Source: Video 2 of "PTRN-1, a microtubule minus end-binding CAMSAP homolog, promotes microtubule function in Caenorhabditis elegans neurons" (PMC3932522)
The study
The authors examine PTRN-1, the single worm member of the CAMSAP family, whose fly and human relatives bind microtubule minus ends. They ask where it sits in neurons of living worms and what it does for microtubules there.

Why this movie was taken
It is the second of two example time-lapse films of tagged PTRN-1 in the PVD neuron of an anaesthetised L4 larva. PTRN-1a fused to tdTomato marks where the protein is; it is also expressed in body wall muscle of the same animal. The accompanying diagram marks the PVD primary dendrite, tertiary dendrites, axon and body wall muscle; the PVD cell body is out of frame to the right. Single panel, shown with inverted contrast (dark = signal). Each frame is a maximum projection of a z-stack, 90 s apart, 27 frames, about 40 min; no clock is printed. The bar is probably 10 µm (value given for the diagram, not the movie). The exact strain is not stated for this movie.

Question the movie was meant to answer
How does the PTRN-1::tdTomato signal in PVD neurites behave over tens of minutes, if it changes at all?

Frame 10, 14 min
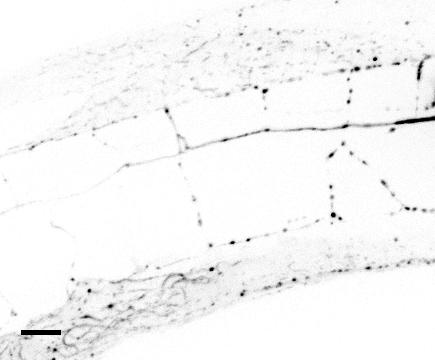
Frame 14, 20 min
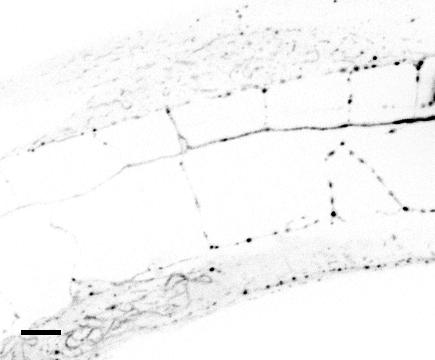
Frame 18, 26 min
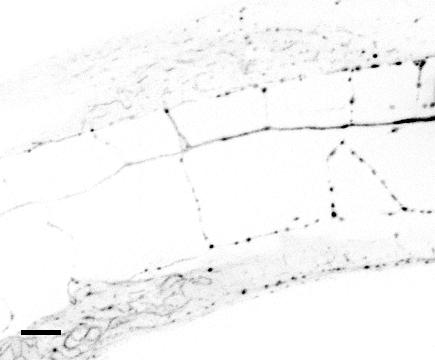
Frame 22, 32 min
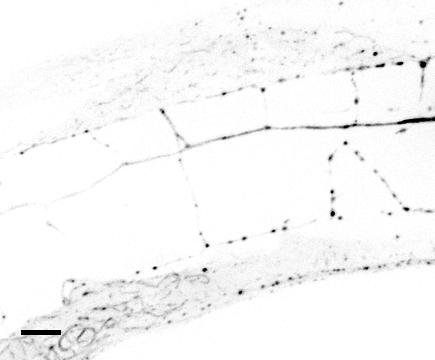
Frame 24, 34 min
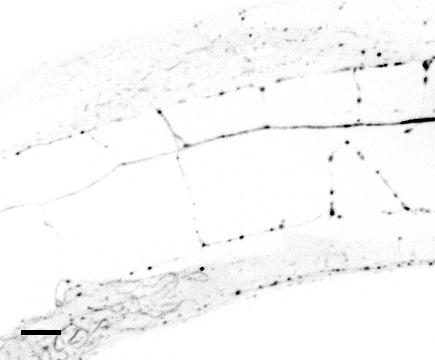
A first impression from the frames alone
PTRN-1 at a junction repeatedly stretches, splays and compacts. Seen: a compact focus about 2 µm long becomes a streak about 5 µm long within one 90 s interval (12-14 min), gathers at the junction by 20 min, splays into both tertiary arms at 22-26 min and is compact again by 30 min, while the branch keeps its course. Known: CAMSAP relatives hold minus ends and are usually described as stationary. Inference: the cluster may be several short microtubules pulled apart and regathered by opposing motors, or a cohesive PTRN-1 assembly that deforms. Repeated recovery to one focus makes simple cargo delivery unlikely.

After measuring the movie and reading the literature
A PTRN-1 cluster stretches, divides and partly regathers
In one worm sensory dendrite, a bright clump of a microtubule-end protein stretches along its branch, joins a neighbour at the branch junction and leaves a piece behind that lengthens and shortens again, a detailed case of the dividing and merging the authors already described, with the cause untested.

The tests that would settle the cause (a dendrite fill, labelled tubulin, motor mutants, an endogenous tag) are absent from both movies, so the mechanism is untested.

PTRN-1 is the worm relative of proteins that hold microtubule minus ends, usually thought of as fixed. The first reader reported that one cluster near a dendritic junction stretches, splays and regathers, and suggested opposing motors or a cohesive assembly.

At this one junction the shape changes are real. For 12 min the cluster is 2.1-2.6 µm long; one frame later it is a 5.4 µm streak with its lower end in place and its upper end at the junction. Tissue drift in that interval is small and sideways. The junction then fills as a Y and is compact at 30 min.

It did not recover to one focus. A separate punctum already lay on the right tertiary arm and the streak joined it. By 19.5 min the material was a junction mass and a residual branch punctum, still apart at 39 min. This is fusion plus division.

The residual punctum lengthened about twofold and shortened again twice. Its signal stayed roughly constant in the first cycle but fell 22% in the second, and the first varies by 10-30% with the measuring window. Clipped pixels add doubt. An automated search flags similar brief stretches in about 14 of 66 tracks here and 8 of 51 in Video 1, while 5 of 21 and 5 of 13 reversible stretches failed the signal test. These flags were not checked singly and neighbours crossing could produce some. They show that the behaviour is probably not special to this junction. The full sequence was not seen again.

Rivals remain. In Video 1 the primary dendrite kinks and its branch-point mass changes shape, and Fig. 3A shows labelled swellings, so a changing varicosity could carry the label. The motor idea treats a punctum as a set of short microtubules. PTRN-1 does colocalise with a microtubule marker, but PTRN-1 without its microtubule-binding domain is still punctate.

The authors state that over 40 min puncta move slowly and are seen dividing, growing, dissolving and merging. The diagram for this movie adds no dynamics. Later work found PTRN-1 mostly immobile in mature PVD shafts. What is left as new is a description of one junction and brief reversible lengthening. I score it as a modest, well-visible case of reported behaviour.

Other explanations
(a) Neurite or varicosity shape change carrying the label (about 25%). For: swellings labelled with PTRN-1 in Fig. 3A; in Video 1 the primary dendrite kinks and its branch-point mass changes shape; the Y mass is a web up to 2.3 µm wide. Against: branch course unchanged, changes local. Not excluded without a fill. (b) Short microtubules pulled apart and regathered by opposing motors, the first reader's idea (about 10%). For: PTRN-1 colocalises with EMTB in PVD. Against: PTRN-1 lacking its microtubule-binding CKK domain is still punctate in PVD; 110 s kymographs show mostly immobile puncta with a few wandering. Motors untested. (c) Liquid-like condensate (under 5%): CAMSAP2 condensates fuse in vitro; untested here. (d) Motion, focus or splicing artefact (under 3%) for the frame-10 streak: others stay sharp, drift small and sideways. For small flagged stretches in other tracks, overlap or noise is more likely than that. (e) Cargo transport: not excluded; the reader's dismissal rested on recovery to one focus, which did not occur.

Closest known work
Nearest: PMC3932522 (source, opened in passages): same movie; states dividing, growing, dissolving and merging. Left as new: only the described sequence at one junction and the brief reversible lengthening of puncta. PMC9714909 (opened in passages): PTRN-1 largely immobile in mature PVD shafts, occasional anterograde movers, more dynamic at growing tips with GIP-2; differs in stage, place and form of motion. PMC7375809 (passages): kinesin-1 moves and dynein clusters the growth-cone MTOC in PVD; gamma-tubulin and RAB-11, not PTRN-1. PMC7063570 (passages): CAMSAP2 with KIFC3 immobilises dendritic microtubules; arrays elongate and move when depleted. PMC9239687 (passages): CAMSAP2 condensates fuse in vitro. PMC3930908 (passages): punctate PTRN-1; no dynamics in the passages seen.

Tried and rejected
Drift or motion blur for the streak. Whole-frame defocus. Saturation alone: the residual changes length while partly unsaturated. Uniqueness of this site: similar flags elsewhere and in Video 1. A cycle back to one focus: two objects persist. My earlier wording of strictly conserved signal: weakened, since frame 25 loses 22% and the first cycle varies 10-30% with window. Component tracking in a check is not a rate (Video 2: 10 stretches, 4 compactions in 537 links; Video 1: 6 and 10 in 364), because links include merges and splits.

